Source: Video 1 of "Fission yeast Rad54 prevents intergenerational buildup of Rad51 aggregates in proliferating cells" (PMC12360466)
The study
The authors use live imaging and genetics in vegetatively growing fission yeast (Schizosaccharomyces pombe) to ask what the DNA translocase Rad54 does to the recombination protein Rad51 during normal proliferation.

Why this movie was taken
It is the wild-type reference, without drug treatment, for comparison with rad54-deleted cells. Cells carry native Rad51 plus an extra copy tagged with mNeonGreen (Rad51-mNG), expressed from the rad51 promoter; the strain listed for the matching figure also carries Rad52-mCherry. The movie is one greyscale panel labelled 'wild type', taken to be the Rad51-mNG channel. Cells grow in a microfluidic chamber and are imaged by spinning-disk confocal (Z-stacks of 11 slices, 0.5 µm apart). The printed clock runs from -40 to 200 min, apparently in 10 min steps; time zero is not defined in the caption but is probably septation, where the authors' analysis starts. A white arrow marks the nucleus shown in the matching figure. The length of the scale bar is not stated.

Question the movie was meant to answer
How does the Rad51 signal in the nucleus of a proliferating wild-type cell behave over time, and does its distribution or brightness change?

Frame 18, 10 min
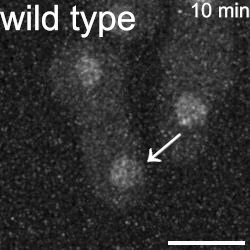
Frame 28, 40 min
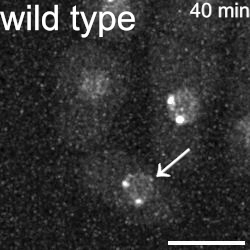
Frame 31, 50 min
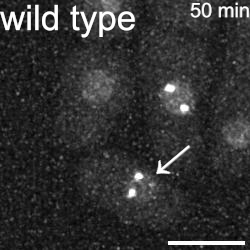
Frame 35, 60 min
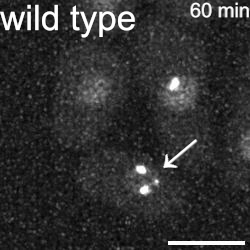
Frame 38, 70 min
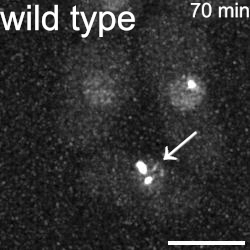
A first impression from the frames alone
Every clear Rad51 focus first appears at the rim of the nucleus. Seen: the neighbour's first patch and second focus, the arrowed nucleus's first pair and small third focus, and the first foci in both neighbour daughters all start at the edge of the projected nuclear signal. In a projection, rim placement means a truly peripheral site, whereas randomly placed sites would often appear central. The 170 min focus even sits at or slightly beyond the edge of the diffuse signal. Inference: spontaneous assemblies may nucleate at particular peripheral DNA (telomeres, rDNA, the mating-type region) or on forks already anchored at pores. From other work, fission yeast arrested forks move to pores after Rad51 loading, so rim placement at first detection suggests either fast relocation or peripheral nucleation.

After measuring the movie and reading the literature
First Rad51 spots often, not always, off-centre
In one movie of normal yeast, six of seven new Rad51 repair spots were first seen in the outer third of the flattened nucleus and one was not, and other cells in the same paper show first spots well inside, so a rule that all spots start at the nuclear edge does not hold.

The deciding tests, 3D position, an envelope marker and faster imaging, cannot be run here. What follows rests on projected positions of few foci.

Rad51 assembles on broken or gapped DNA, and damaged forks in fission yeast can be carried to nuclear pores, so where foci first appear matters. The first reader saw every clear focus start at the rim and inferred peripheral birth sites or forks already at pores.

The movie has 25 real time points, 10 min apart. Measured against the fitted diffuse nuclear signal, 6 of 7 first detections lie at 0.71-0.89 of the projected radius and one, in the upper daughter, at 0.51. "Every" is wrong. Two of the six are weak; without them it is 4 of 5. The 170 min focus is inside the edge, not beyond it.

In simulated projections random foci had median 0.60 and near-envelope foci 0.75. The wild-type foci fit the envelope model and differ from random: P about 0.0006 if independent, 0.019 by nucleus, 0.027 with sisters averaged. Noise specks are not rim-biased. So the outward shift in this movie is not a fitting artefact. But it was noticed in these same frames, and it vanishes (P=0.35 by nucleus) if a central patch in the arrowed nucleus at 20 min, bright but below the z limit, is the true first focus.

It did not repeat in the one other movie: 0 of 3 first foci in two rad54-deleted sister nuclei reach 0.70. That fits random placement but is too few to exclude the envelope model firmly (P=0.04 or 0.13) or to show a strain difference (by nucleus P=0.20 or 0.33). Pooling is equally undecided (P=0.15 or 0.049). In wild type, Fig. 6B, one cell at 4 min spacing with the nucleus marked by Pcn1, shows the first focus inside, by eye.

The source displays the arrowed nucleus (Figs 4C, S9A) without remarking on position in the text read; S7 and S15 add no positions. It suggests late-replicating subtelomeric heterochromatin as one possible trigger. The nearest paper shows one arrested fork peripheral in about 70% of S-phase cells against 45% without arrest; a modest excess here would be a familiar effect.

My reading: an outer-weighted small sample, chance more likely than not (55%), a modest known-type bias possible (28%). Envelope contact, pore anchoring and DNA identity are untested.

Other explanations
1. Modest real peripheral preference in wild type, e.g. Rad51-loaded forks visiting pores; about 28%. FOR: one engineered fork barrier in fission yeast is peripheral in about 70% of S-phase cells against about 45% without arrest, for about 20 min, needing Rad51; 6 of 7 foci here fit the near-envelope model; neighbour foci are later further in. AGAINST: upper daughter and Fig. 6B; no envelope marker; arrowed and neighbour foci stay visible about 50-60 min, longer than pore contact (though position, not lifetime, is the test).
2. Birth at fixed peripheral DNA (subtelomeres, rDNA, mating-type region); about 10%. FOR: subtelomeric heterochromatin replicates in late S, when the paper places foci. AGAINST: the same passage says centromeric and mating-type heterochromatin replicates early; interior first foci; no locus marker, so untested.
3. Fitting, projection or detection artefact; about 7%. FOR: the edge comes from diffuse signal. AGAINST: fitted bias in simulation about +0.02 (random) and -0.01 (envelope), and noise specks are not rim-biased.
4. Birth inside and movement outward within 10 min: compatible with any of these; the 20 min central patch is a weak hint. Untestable at this frame rate.

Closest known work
PMC7648084 (opened), nearest: in fission yeast one engineered arrested fork relocates to nuclear pores in S phase after Rad51 loading, about 70% against 45% peripheral. Same: species, Rad51-dependent, S phase. Differs: a LacO-marked locus with a pore marker, not spontaneous Rad51 foci. It reports that irregular nuclear shape prevented classical zoning, a caution for this measurement too. Left as new: only projected first-detection radii of 7 spontaneous foci.
PMC9258583 (opened): peripheral RPA megafoci, with Rad51 and Rad54 recruited, after severe Mcm4 loss; not unperturbed wild type.
PMC11708773 (opened): Slx8 focus peripheral in about 65% of S-phase cells, marking centromeres and mating-type region; not Rad51.
PMC5113167, PMC8701742 (abstracts only): reviews of lesion relocation.
PMC12360466: source, opened in part. Searches 25, 33, 36 returned no paper mapping where spontaneous Rad51 foci first appear in the fission yeast nucleus; the search is limited to open titles and abstracts.

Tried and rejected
First ellipse fit was mis-seeded from 40 min on; not used. Three clipping levels changed first-detection r by 0.02 or less, so clipping is not the cause. Noise specks as the source of rim spots: rejected. In a check the rad54-deleted set wrongly counted one nucleus twice (0.36 and 0.60); redone with either value in a check, and the a check and 35 conclusions from that set are replaced. In the mutant movie, fits of the arrowed nucleus after 20 min are unreliable and unused; one small rim speck in the lower nucleus at 10 min (visible in the a check picture) did not pass detection and was not counted. Figure pixels were not available to scripts, so Fig. 6B is judged by eye.

